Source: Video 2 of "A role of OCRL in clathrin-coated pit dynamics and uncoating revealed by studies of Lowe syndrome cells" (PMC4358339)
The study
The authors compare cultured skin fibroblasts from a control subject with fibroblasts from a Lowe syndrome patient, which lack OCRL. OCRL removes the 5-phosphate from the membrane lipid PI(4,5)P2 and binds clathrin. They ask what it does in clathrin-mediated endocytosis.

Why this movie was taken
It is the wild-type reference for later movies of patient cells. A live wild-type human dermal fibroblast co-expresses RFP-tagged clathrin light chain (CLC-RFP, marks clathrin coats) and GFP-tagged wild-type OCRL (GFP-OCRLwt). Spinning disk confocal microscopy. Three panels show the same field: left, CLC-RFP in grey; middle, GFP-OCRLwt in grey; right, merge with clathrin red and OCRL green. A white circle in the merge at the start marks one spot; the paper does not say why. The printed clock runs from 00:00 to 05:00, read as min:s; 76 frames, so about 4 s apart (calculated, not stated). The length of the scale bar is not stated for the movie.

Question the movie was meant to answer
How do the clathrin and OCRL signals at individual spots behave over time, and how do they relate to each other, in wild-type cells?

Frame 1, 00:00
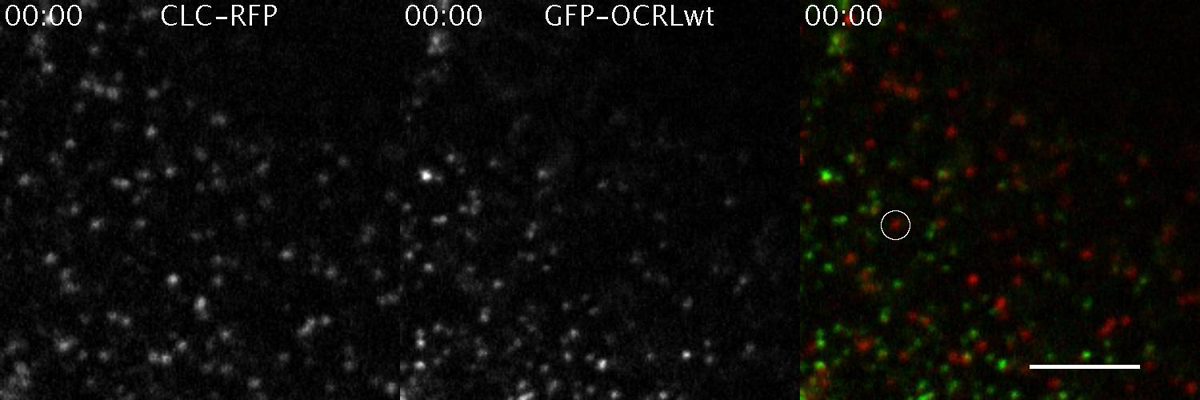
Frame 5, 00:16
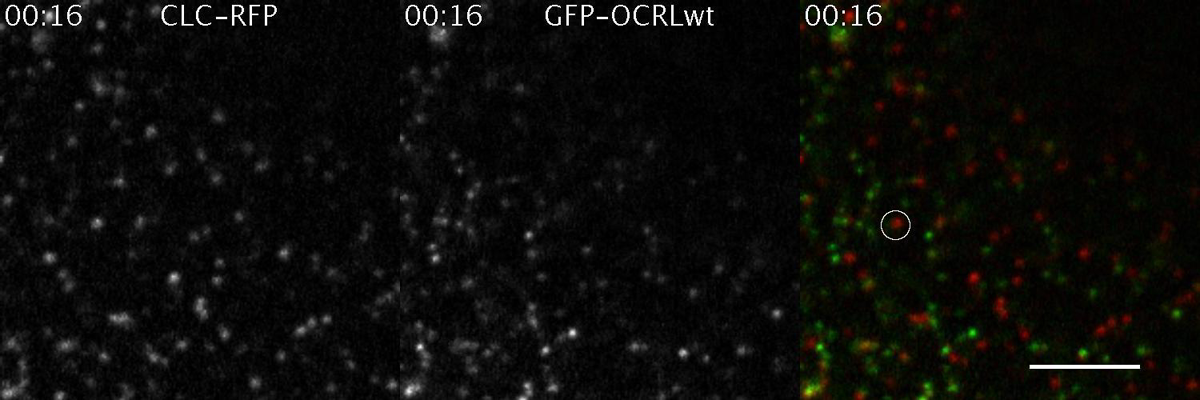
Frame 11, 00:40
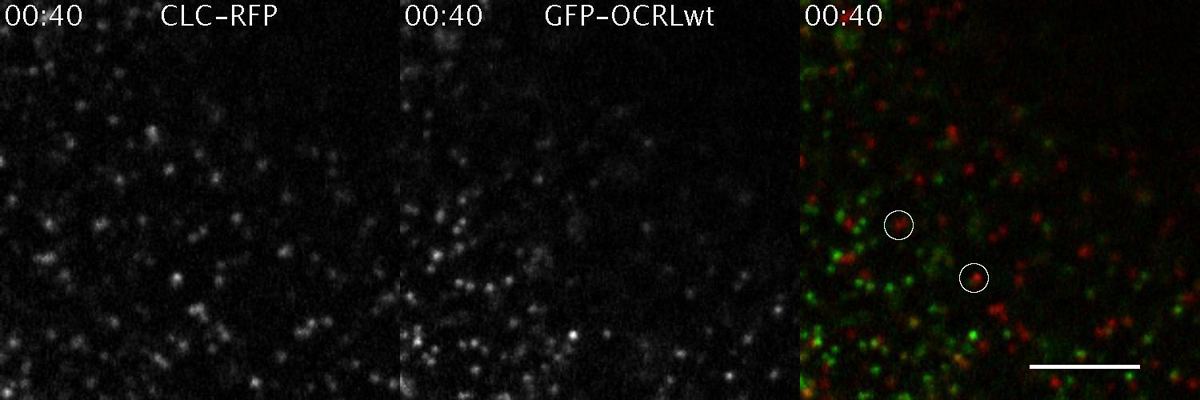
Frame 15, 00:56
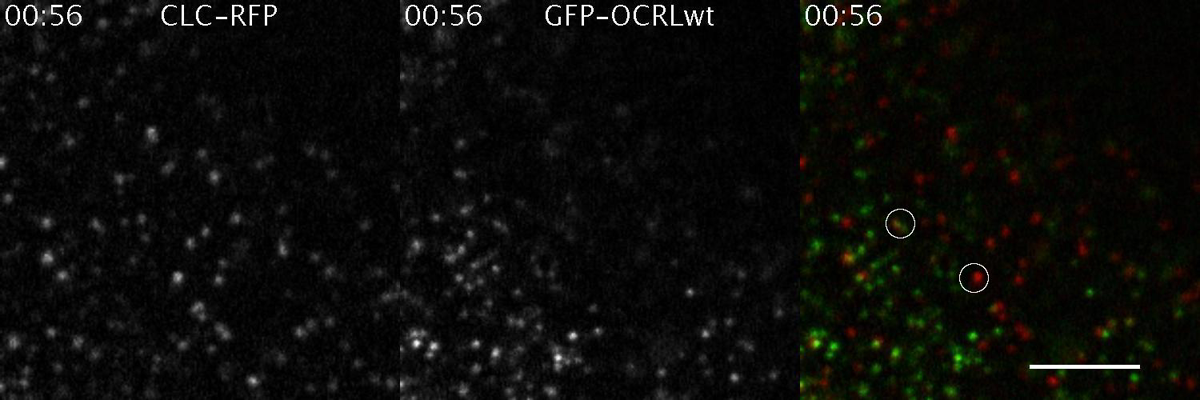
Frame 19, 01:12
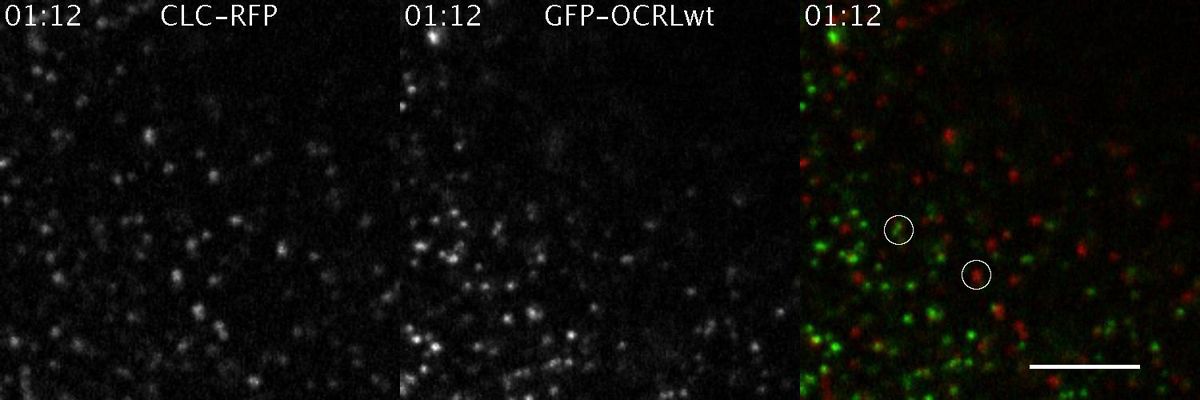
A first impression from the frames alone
OCRL arrives late at all three tracked coats, after very different waits. All three tracked sites run through the same order: clathrin alone, a short shared phase, OCRL without clathrin, then neither. The clathrin-only phase lasts about 50 s at the first site and over a minute at the second. At the third it lasts about two minutes to the first edge contact. The shared phase is far less variable, at roughly 20-30 s. A local change in the coat, probably around scission, therefore seems to gate OCRL arrival rather than time since assembly. Neither scission nor lipid is visible. The circles were chosen by the authors, so selection is possible.

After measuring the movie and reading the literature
OCRL arrives as the clathrin coat leaves
In one normal skin cell the enzyme OCRL, where it was clearly seen to join a clathrin-coated spot, usually peaked within 20 seconds of coat loss, whether the coat was short- or long-lived, which agrees with published work; a second cell did not clearly repeat the independence from lifetime.

A clathrin-coated pit grows, pinches off and sheds its coat; OCRL is a lipid phosphatase that works near the end. The reader saw three circled pits gain OCRL late after different waits and proposed that a coat change around scission, not elapsed time, brings it in. Scission, lipid and cause cannot be tested in these movies, and the one repeat of the timing test I could run came out against lifetime independence.

The sequence is real at three of three sites. The numbers need correcting. Two sites are already coated in the first frame, so their waits (52 and 88 s) are minima; only the third shows its birth (about 150 s). Shared phases are 24, 24 and 48 s at quarter height and 4-16 s at half height. They vary less than waits in seconds, but not clearly in proportion.

Because the circles were chosen, I tracked all clathrin spots. In Video 2, 50 of 146 tracks lacked OCRL at the start and had it at the end, 34% against 14% at displaced positions; in the rescue cell 72 of 156, 46% against 17%. Late arrival is therefore general to both cells, but not to every track.

Timing relative to pit age is weaker. In Video 2, 23 of 53 eligible tracks had a clear OCRL peak, 19 of them within 20 s of coat loss, and their lead did not grow with lifetime. A looser detection threshold kept the clustering (21 of 25) but made the slope uncertain. In the rescue cell only 36 of 53 peaked near loss, no better than displaced positions, and lead grew with lifetime; keeping isolated spots did not change this. Requiring OCRL at the clathrin end makes the shared phase look fixed even at displaced positions, so that comparison was dropped.

With inactive OCRL, late arrival was not above chance in unselected tracks (10 of 221), because OCRL mostly stays with clathrin throughout, though three circled sites gain it late. Coat loss may thus depend on OCRL as much as OCRL follows the coat; 'gating' has no shown direction.

The paper states and plots late arrival (Fig 4D). Taylor et al. 2011 found OCRL1 only after scission, with the uncoating factor GAK, and the same recruitment order at structures of different lifetimes. Late arrival is known; what is left is a per-pit number from one cell that did not repeat.

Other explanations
1. OCRL helps cause coat loss, so the shared phase is its working time. For: with inactive OCRL clathrin stays for minutes beside OCRL at 3 of 3 circled sites, with no OCRL rise at track end. Against as the sole cause: OCRL still arrives late at those sites, so something upstream recruits it. About 50%; compatible with the main explanation.

2. OCRL arrives a set time after assembly. Against in Video 2: peak SD 52 s from birth, 19 s from loss. In Video 4 the gap is small (32 vs 26 s). About 7%.

3. OCRL arrives at a fraction of pit lifetime, so wait and shared phase both scale. For: Video 4 slope 0.35. Against: Video 2 slope 0.0 at k = 6 and 0.03 at k = 8. About 15%.

4. Chance overlap with unrelated OCRL structures. For: displaced positions give about 10 clathrin-first terminal overlaps per offset against 25 real ones in Video 2; site 3 has a neighbour at its edge. Against: 34% vs 14% late arrivals. Full explanation under 3%; contaminant near certain.

5. Author selection of circles. True of the circles; unselected tracks still show late arrival, in a third to a half of tracks. About 5% as full explanation.

6. Interval-definition artefact. Confirmed danger: requiring OCRL at the clathrin end makes the shared phase short and lifetime-independent even in displaced controls (SD 15-18 s, slope 0.06-0.14).

7. Bleaching or focus. Rejected: channels change in opposite directions, at different times per site.

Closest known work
PMC3062526 (Taylor et al. 2011, passages opened), the nearest: about 1,000 profiles per protein aligned to scission; OCRL1 recruited only after scission, in the GAK module; same proteins in the same order at structures of different sizes and lifetimes. Same: late, scission-linked arrival across lifetimes. Differs: mouse 3T3 cells, TIRF, aligned to scission and not to clathrin loss; lifetime classes compared for amount recruited; no OCRL-specific lifetime panel seen in the text read.

PMC4358339 (source, passages and figures opened): same movie and same late arrival, as averages.

PMC12146748 (passages opened): late GAK burst coincident with clathrin loss; different protein.

Erdmann et al. 2007, cited by the source for the same observation: not found by search, not opened.

Left as new: only a per-pit, lifetime-resolved number for OCRL, from 23 pits of one cell and not repeated in the second.

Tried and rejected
Largest-overlap OCRL run: lifetime-independent shared phase in Video 2 (slope 0.12 vs control 0.58, n = 21) but not in Video 4 (0.64 vs 0.49). Terminal-run selection: dropped, displaced controls give the same result. Birth-aligned averages: 48% of OCRL-bearing full tracks in Video 2 have OCRL at or before clathrin detection, probably intracellular structures or late detection; left out of the timing test. Video 4 terciles: half-rise 20, 24 and 8 s before loss, intervals wide, not a clean repeat. Isolation filter: no rescue of Video 4. Part of a check's last block (Video 4, k = 8) was cut off in the output and is not used. Video 3 track ends are partly tracking losses, so it is only a rough control. Drift estimate from averaged frames was unreliable.

